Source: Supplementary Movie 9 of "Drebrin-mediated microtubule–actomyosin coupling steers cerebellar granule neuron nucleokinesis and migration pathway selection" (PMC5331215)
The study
The authors ask how microtubules and actomyosin work together in migrating mouse cerebellar granule neurons, using drebrin, a protein that links actin filaments to microtubule plus ends by binding EB3. They perturb drebrin and follow cell movement in culture and in brain slices.

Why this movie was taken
It is the test condition of a pair. Postnatal day 7 mouse cerebellum was electroporated and kept as a living ex vivo slice. Cells express EB3M, the drebrin-binding region of EB3, from the NeuroD1 promoter (active in granule neurons); it titrates drebrin off microtubule plus ends. The paired control is EB1M, which cannot bind drebrin. H2B-mCherry (red) marks nuclei of transfected cells; cell bodies, processes and untransfected cells are not labelled. Single panel, spinning disk confocal. The printed clock (h:min:s) runs from 00:00:00 to 12:13:36 over 49 frames, about 15 min apart. Scale bar 10 µm. In the related figure the cerebellar surface is at the top; this is probably so here, but is not stated for the movie.

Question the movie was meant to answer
How do the labelled nuclei move over about 12 h with EB3M present: which ones move, in what directions relative to the slice surface, how far and how steadily?

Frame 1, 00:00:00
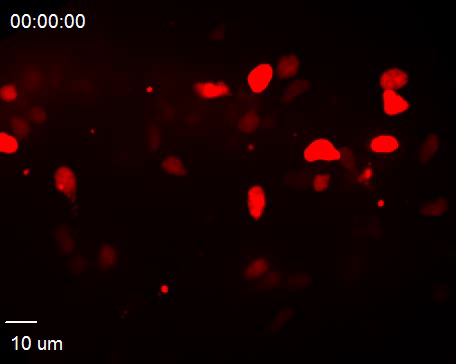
Granule neurons in this postnatal day 7 cerebellar slice are at the age when they leave their birthplace, the external germinal layer under the surface. In normal development, they first migrate tangentially within that layer, then turn radially and descend through the molecular layer, often along Bergmann glia, to the internal granule layer. Each cell extends a leading process; actomyosin and microtubules then bring the centrosome and nucleus forward in steps. Drebrin binds actin filaments and EB3 at microtubule plus ends, so it could couple the two systems and help steer the cell. EB3M should draw drebrin away from those plus ends, testing whether that coupling governs nuclear movement and its direction.

H2B-mCherry shows only transfected nuclei, roughly 6–11 µm long, many of them loosely grouped toward the presumed surface and others scattered deeper. Some near the surface are elongated parallel to it, whereas a deeper nucleus tapers away from it, shapes compatible with tangential and radial orientation respectively. A single frame cannot show whether either is moving. Brightness varies, probably with plasmid dose and focal depth. Tiny compact puncta are too small for intact nuclei and may be fragments of dead cells, so they should not be tracked as neurons.

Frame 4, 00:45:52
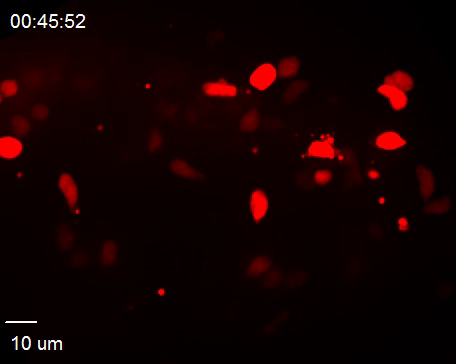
At least one EB3M-expressing neuron can still move its nucleus efficiently: a dim nucleus at middle depth, close to the border of the imaged field, advances about 11 µm away from the presumed surface in 46 min. It stretches along its path in the first 15 min, slows, then advances again, as expected if cytoskeletal forces pull a deformable nucleus toward an unlabelled leading process. Two other nuclei stretch and shift about 3–4 µm deeper or obliquely. Near the surface, a flat nucleus slides about 2–3 µm tangentially, while most nuclei hardly move. How far EB3M contributes to this uneven motility cannot be judged without EB1M.

One very bright nucleus shrinks and rounds, then by 00:45:52 is ringed by H2B-positive fragments, probably apoptosis; whether from plasmid load, EB3M or slicing is unknown. Elsewhere, a small chromatin cluster appears and travels about 9 µm in 30 min, perhaps dead-cell debris carried by an unlabelled phagocyte such as a microglial cell, so its movement should not count as neuronal migration.

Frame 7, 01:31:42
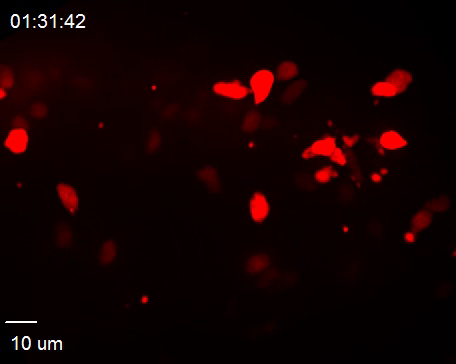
Two neurons keep moving with EB3M present, but along different axes. The same dim nucleus near the border of the field moves another 12 µm deeper in 46 min, fastest in the last 30, so it has now descended well over 20 µm. It narrows into an hourglass shape at 01:16:26, then rounds up, as if its front were pulled through a tight passage before its rear caught up. Another dim nucleus moves about 9 µm mostly parallel to the surface, slows, then broadens with its long axis tilted deeper, possibly the start of a turn. Near the surface, the flat nucleus slides another 3 µm tangentially; a bent nucleus farther along flattens by losing its deeper-pointing lobe, while a large bright nucleus draws out a deep-pointing tip in the last 15 min. Most others stay put.

Around the presumed dying cell, H2B-positive material spreads into irregular, branching patches reaching adjacent cells. Uptake by unlabelled phagocytes, perhaps microglia, would fit, as would a probable single punctum travelling about 14 µm, but neither is proven.

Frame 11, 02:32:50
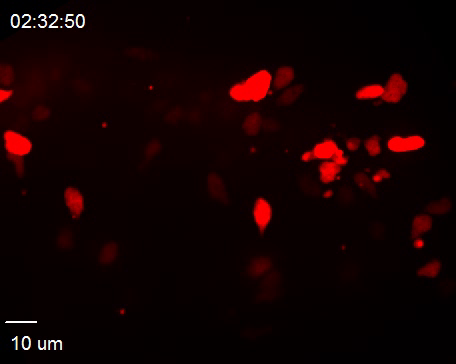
Labelled neurons keep moving with EB3M present, but their axes remain mixed. Near the surface, two flat nuclei slide about 4–5 µm tangentially in opposite directions. Below them, a dim nucleus on the surface side of a very bright one fades from view by 02:17:34 while a dim tail grows out on the deeper side, about 6 µm long by 02:32:50; one neuron is probably threading its nucleus deeper past its bright neighbour. Elsewhere, a bright nucleus first sends out a narrow tip parallel to the surface, fills it to become a bilobed rod about 11 µm long, and then draws up its rear. This front-first sequence suggests pulling toward an unlabelled leading process. Another nucleus, first seen as a tip at the field's edge, travels about 9 µm inward and obliquely deeper, slowing toward the end.

Pointing deeper does not guarantee descent: the large nucleus near the surface loses its deep tip within 30 min, weakening any reading of that tip as radial commitment. A deeper bright nucleus extends, shortens and re-extends a tip while advancing only about 2 µm. A dim, tilted nucleus narrows and moves roughly 4 µm obliquely deeper, compatible with the suspected turn.

Beside the presumed dying cell, a strand of H2B-positive material gathers into rounded clumps, probably debris being handled by phagocytes.

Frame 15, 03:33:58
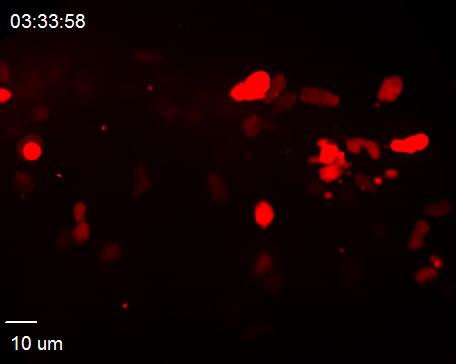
Tangential and deepward movement continue side by side with EB3M present. Near the surface, the flat nucleus travels about 16 µm parallel to it in 61 min, advancing in every interval; it sends a dim leading part forward before its rear follows. In the opposite half of the field, three neurons move deeper. The dim nucleus threading past its very bright neighbour comes free and rounds up by 03:03:25, probably about 17 µm below where it started some 75 min earlier. A second dim nucleus stretches and descends about 10 µm, mostly before 03:03:25. A third sends out a thin tip at 03:18:41, then pushes much of its chromatin into it, becoming an hourglass about 13 µm long. The neuron suspected of turning stays tilted but gains no ground, so its turn is not confirmed. The bright deep nucleus lengthens its tip, withdraws it and rounds up with almost no advance, so probing need not become translocation.

A very bright nucleus shifts about 5 µm, then condenses within 15 min into a sphere inside a dim H2B halo. This suggests early apoptosis, although mitotic rounding is possible. Beside the dying cell, two clumps I called debris join into a stable arch, so they may be one bent nucleus.

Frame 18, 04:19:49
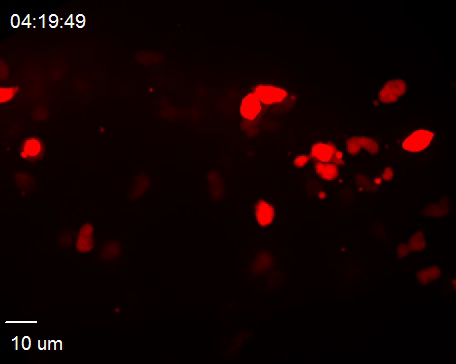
Near the surface, neurons move along different axes from almost the same place. The flat nucleus keeps sliding, about 10 µm farther by 04:04:33, until it passes behind the two very bright, overlapping nuclei; it has now run roughly 30 µm parallel to the surface, the longest tangential journey so far. The bright pair pushes out a narrow deep-pointing tip by 03:49:15; by 04:19:49 one nucleus lies deeper and the other farther along the surface, probably after roughly 8–9 µm each, although overlap leaves their identities uncertain. The hourglass nucleus completes its step: by 04:04:33 its rear lobe has joined the front, which gained only about 3 µm, so most of the movement is the rear catching up, as rear contraction or forward pulling could produce. The neuron that descended over 20 µm in the first 90 min squeezes a lobe obliquely deeper through a narrow neck, and a dim deep one moves about 6 µm obliquely deeper. The bright bilobed rod draws up its rear while moving tangentially. Translocation therefore continues with EB3M, without one common direction.

The condensed sphere sheds small H2B-positive bodies without forming a metaphase plate or dividing, favouring apoptosis over mitosis. Beside the earlier dying cell, a rounded lobe emerges through a thin link; it could be debris or a deforming nucleus.

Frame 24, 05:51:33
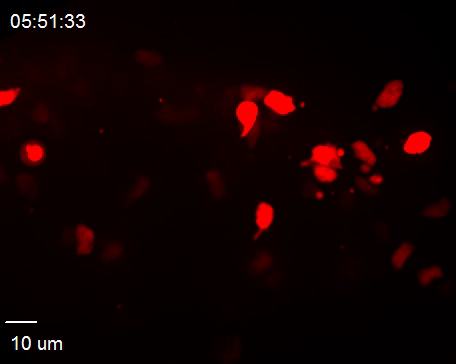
With EB3M present, neurons are still pulling on their nuclei, but much of that pull now deforms them rather than carrying them far. The bright deep nucleus draws out a deep-pointing tip from 04:50:24 and keeps it for an hour, thinning it into a tail about 4 µm long, while its main body advances only about 1 µm. Force probably acts at its front without enough movement of the rear. The deeper of the two very bright nuclei first rounds up, then extends its own deep-pointing tip in the last 30 min; its partner slides about 4 µm along the surface and slightly deeper. By contrast, the nucleus squeezed through a narrow neck transfers its chromatin forward and becomes a compact rod, completing a step of about 4 µm obliquely deeper.

The arch turns, straightens and pushes out a deeper lobe, favouring one deformable nucleus, although fragmentation remains possible. The condensed sphere stays undivided, with small bodies shifting inside its halo, which strengthens the case for apoptosis.

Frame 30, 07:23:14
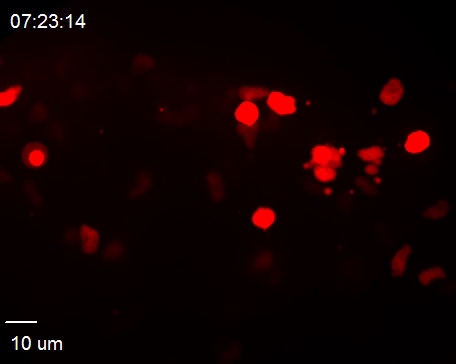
With EB3M present, the labelled neurons go through a mostly stalled phase: their nuclei change shape but hardly translocate. The deeper of the two very bright nuclei pulls in its deep-pointing tip within 15 min and rounds up. The bright deep nucleus withdraws its tail over about 45 min, briefly becomes bilobed on an oblique axis, then rounds again; neither gains measurable ground. The chromatin relaxes back into the stationary body, so the forward force probably faded or slipped before the rear could follow. Without EB1M, these failed steps cannot be blamed on lost drebrin–EB3 coupling.

Limited deepward movement continues. A nucleus near the deep edge of the group stretches front-first, its leading end advancing about 3 µm while its rear barely moves, and a dim nucleus narrows and shifts about 3 µm obliquely deeper, mostly late.

The supposed arch now turns beside separate rounded bodies, so I should not have favoured one deformable nucleus; fragmentation is at least as likely. The condensed sphere remains undivided within its halo, consistent with apoptosis.

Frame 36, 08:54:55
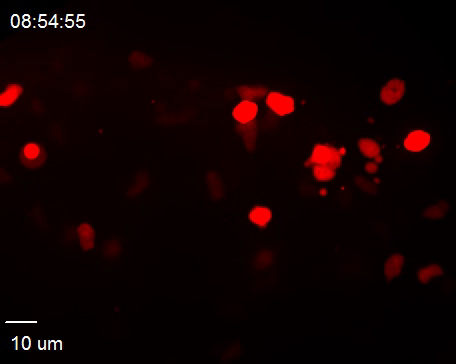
With EB3M present, the mostly stalled phase continues, although one neuron finishes a step already begun. Near the deep edge of the group, the nucleus that had stretched front-first pulls in its tapered rear by 07:53:47 and becomes a compact oval, ending about 3 µm obliquely deeper. Its rear gains more ground than its front, so forward pulling, rear contraction or both can still complete translocation in this cell. Farther along, a very dim nucleus appears to descend about 7 µm, though its faintness makes the track less certain.

The bright deep nucleus repeatedly makes short points on changing sides, then rounds up without net advance beyond slight whole-field drift, suggesting brief forces without sustained traction. Most others hold position.

The supposed arch rounds by 07:38:31 into a smooth body about 7 µm long, distinct from smaller ones; a surviving nucleus beside debris now seems at least as plausible as fragmentation. The condensed sphere shifts within its halo, still undivided after five hours, making mitosis very unlikely.

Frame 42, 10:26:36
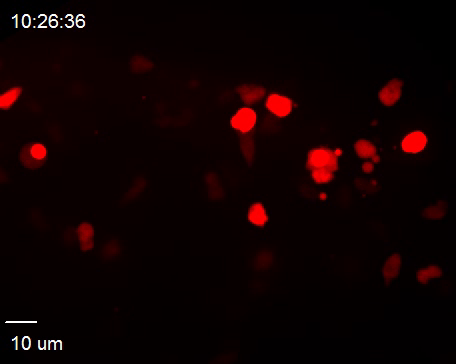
With EB3M present, most neurons stay stalled, but slow deepward movement resumes near the surface. The very bright nucleus that withdrew its tip hours ago now descends about 2–3 µm in small steps, slightly faster in the last 30 min, without stretching. Just beneath it, a dim nucleus with a deep-pointing taper descends about 4 µm, keeping that shape. The two may share a path, such as a Bergmann fibre, but overlap leaves this a guess. The bright partner barely moves, so radial capacity varies between neighbours.

Deeper, force still acts on nuclei without carrying them: one draws out a thin deep-pointing tip late and two others constrict into two lobes, while the bright deep nucleus makes and loses a short deep-pointing tip, then elongates without advancing. Their forward pull probably lacks traction or rear movement.

The condensed sphere shifts around its halo, still undivided, and the H2B-positive clump beside the earlier dying cell loses its side projection and compacts, consistent with dead-cell remains.

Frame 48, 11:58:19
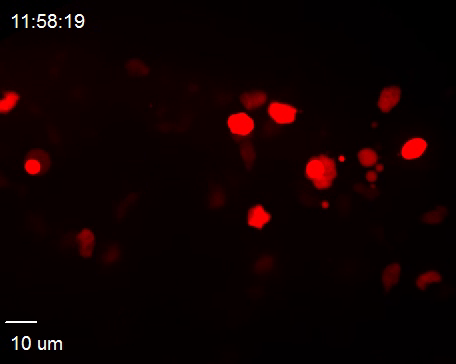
With EB3M present, two dim neurons at middle depth move their nuclei again after hours at rest. The one that drew out a thin deep-pointing tip earlier now brings its body along: it advances about 5 µm obliquely deeper beyond tissue drift, mostly after 11:12:27, staying narrow, with its rear following. Its neighbour, constricted into two lobes, empties its rear lobe into the front one and becomes compact by 11:58:19; its rear gains about 3 µm while its front gains less, the rear-catching-up half of a step. Their forward pull evidently had not been lost for good.

Other nuclei deform without translocating. By 11:12:27 the deeper of the very bright pair near the surface has pushed a curved, deep-pointing tail of about 4–5 µm out of its rounded body. The tail shortens to a point within 15 min and is gone by 11:43:02, leaving the nucleus compact. This repeats its earlier failed attempt: a brief forward pull probably fades before the rear can follow. The bright partner becomes angular along the surface, and the bright deep nucleus ends star-shaped, as if pulled or pressed from several sides.

Most nuclei and debris also shift together about 1–2 µm deeper, nearly all in the last 45 min, indicating tissue drift. The condensed sphere crosses its halo, undivided, and the H2B-positive clump compacts further, both consistent with dead-cell remains.

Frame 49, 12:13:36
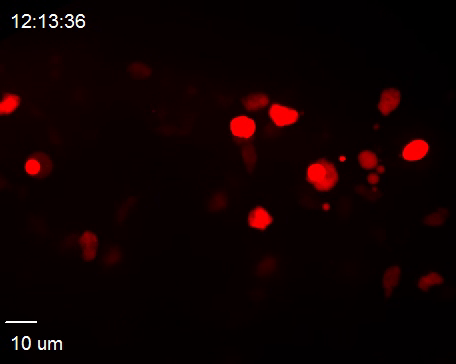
With EB3M present, the two dim neurons at middle depth continue their late steps: the nucleus that emptied its rear lobe becomes a compact oval, and the narrow one draws its rear up, each gaining about 1 µm beyond the shared drift of roughly 0.7 µm deeper. Others only change shape. The bright deep nucleus blunts its sharp points within 15 min, so the forces behind its star shape were brief or poorly anchored. The bright partner near the surface tapers further along it, and a nucleus at the deep edge lengthens its deep-pointing end by about 1 µm with little advance of its body. The dying cells' remains stay compact and undivided.

Over 12 h, a minority of nuclei travelled, in steps of about 3–16 µm separated by pauses of up to nine hours, along tangential, oblique and deepward axes. Steps could add up: one neuron ended about 40 µm deeper. Most movement came in the first four to five hours; later, most nuclei extended and withdrew tips in place. Weakened drebrin–EB3 coupling could cause this poor traction and mixed direction, but slice decline or phototoxicity could add to the stall. The two late restarts argue against a complete loss of motility; judging EB3M's share needs EB1M.

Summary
Migrating granule neurons extend a leading process, then pull and squeeze the nucleus after it. Drebrin can link actin to EB3 at microtubule plus ends, and EB3M should weaken that link. Only H2B-mCherry nuclei are visible here, so forces must be inferred from their shapes.

Nuclei still translocated with EB3M present, mostly during the first four to five hours. Several stepped about 7–17 µm deeper, obliquely or parallel to the surface, often stretching front-first before the rear followed. Steps could add up: one neuron descended over 20 µm by 01:31:42 and about 40 µm in all, and a flat nucleus ran roughly 30 µm along the surface by 04:04:33. Another probably threaded about 17 µm deeper past a bright neighbour by 03:03:25, and one passed through an hourglass shape between about 03:18 and 04:04. From about 04:50 deformation increasingly replaced travel. The bright deep nucleus made a tail by 05:51:33 but had withdrawn it by 07:23:14, and a very bright nucleus near the surface twice extended and lost a deep-pointing tail. Small deepward steps never stopped entirely: after about 11:00 two dim nuclei that had rested for seven to nine hours moved about 3–6 µm deeper.

At least one cell, probably two, died. Their H2B-positive remains persisted to 12:13:36.

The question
The movie answers this partly. A minority of nuclei moved unsteadily, in steps of about 3–17 µm and net distances of up to about 40 µm, while many others stayed near their positions. Directions were mixed: tangential near the surface (02:32:50–04:04:33), and oblique or deepward in other cells (00:45:52, 01:31:42, 03:33:58–05:51:33). Shared tissue drift, about 2 µm deeper, came mainly after 11:00 and does not explain these steps.

In the paired EB1M movie, nuclei moved about as often at first: over two-hour spans in the first four hours, roughly 15–30% of tracked nuclei moved more than 4 µm in either slice. Between four and eight hours this was 15–27% with EB1M but 5–10% with EB3M, and EB1M neurons still made long descents of over 20 µm. This fits an EB3M effect on sustained radial movement, but it is one slice each and a rough count. The EB1M slice also slows after eight hours, so slice age or phototoxicity may contribute to the late stall. Depth is relative to a presumed surface, and overlap, faint nuclei and focus make some tracks uncertain; replicate slices with tracked angles and distances are needed.

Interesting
Nuclei repeatedly extended thin tips and withdrew them without advancing. Forward force may be reaching the nuclear envelope without traction or rear movement. The deformation is clear, its mechanism a guess. Imaging centrosomes, F-actin, myosin II and the nuclear envelope, with acute myosin or dynein inhibition, in EB3M and EB1M cells would test this.

Some nuclei narrowed to an hourglass before the rear caught up. A tight tissue passage or an actomyosin constriction could do this; I am fairly sure of the shape, not the cause. Labelling membranes, Bergmann glia and myosin would separate them, and repair markers would show whether squeezing damages DNA.

Two presumed dying cells ended as a bright H2B-positive sphere within a dimmer body, one staying so for over eight hours. This could be condensed chromatin with leaked H2B, or a corpse held inside a phagocyte. Death is likely, engulfment speculative. Caspase-3 and membrane-integrity reporters, plus labelled microglia, would test both, with EB1M and non-electroporated slices as controls.

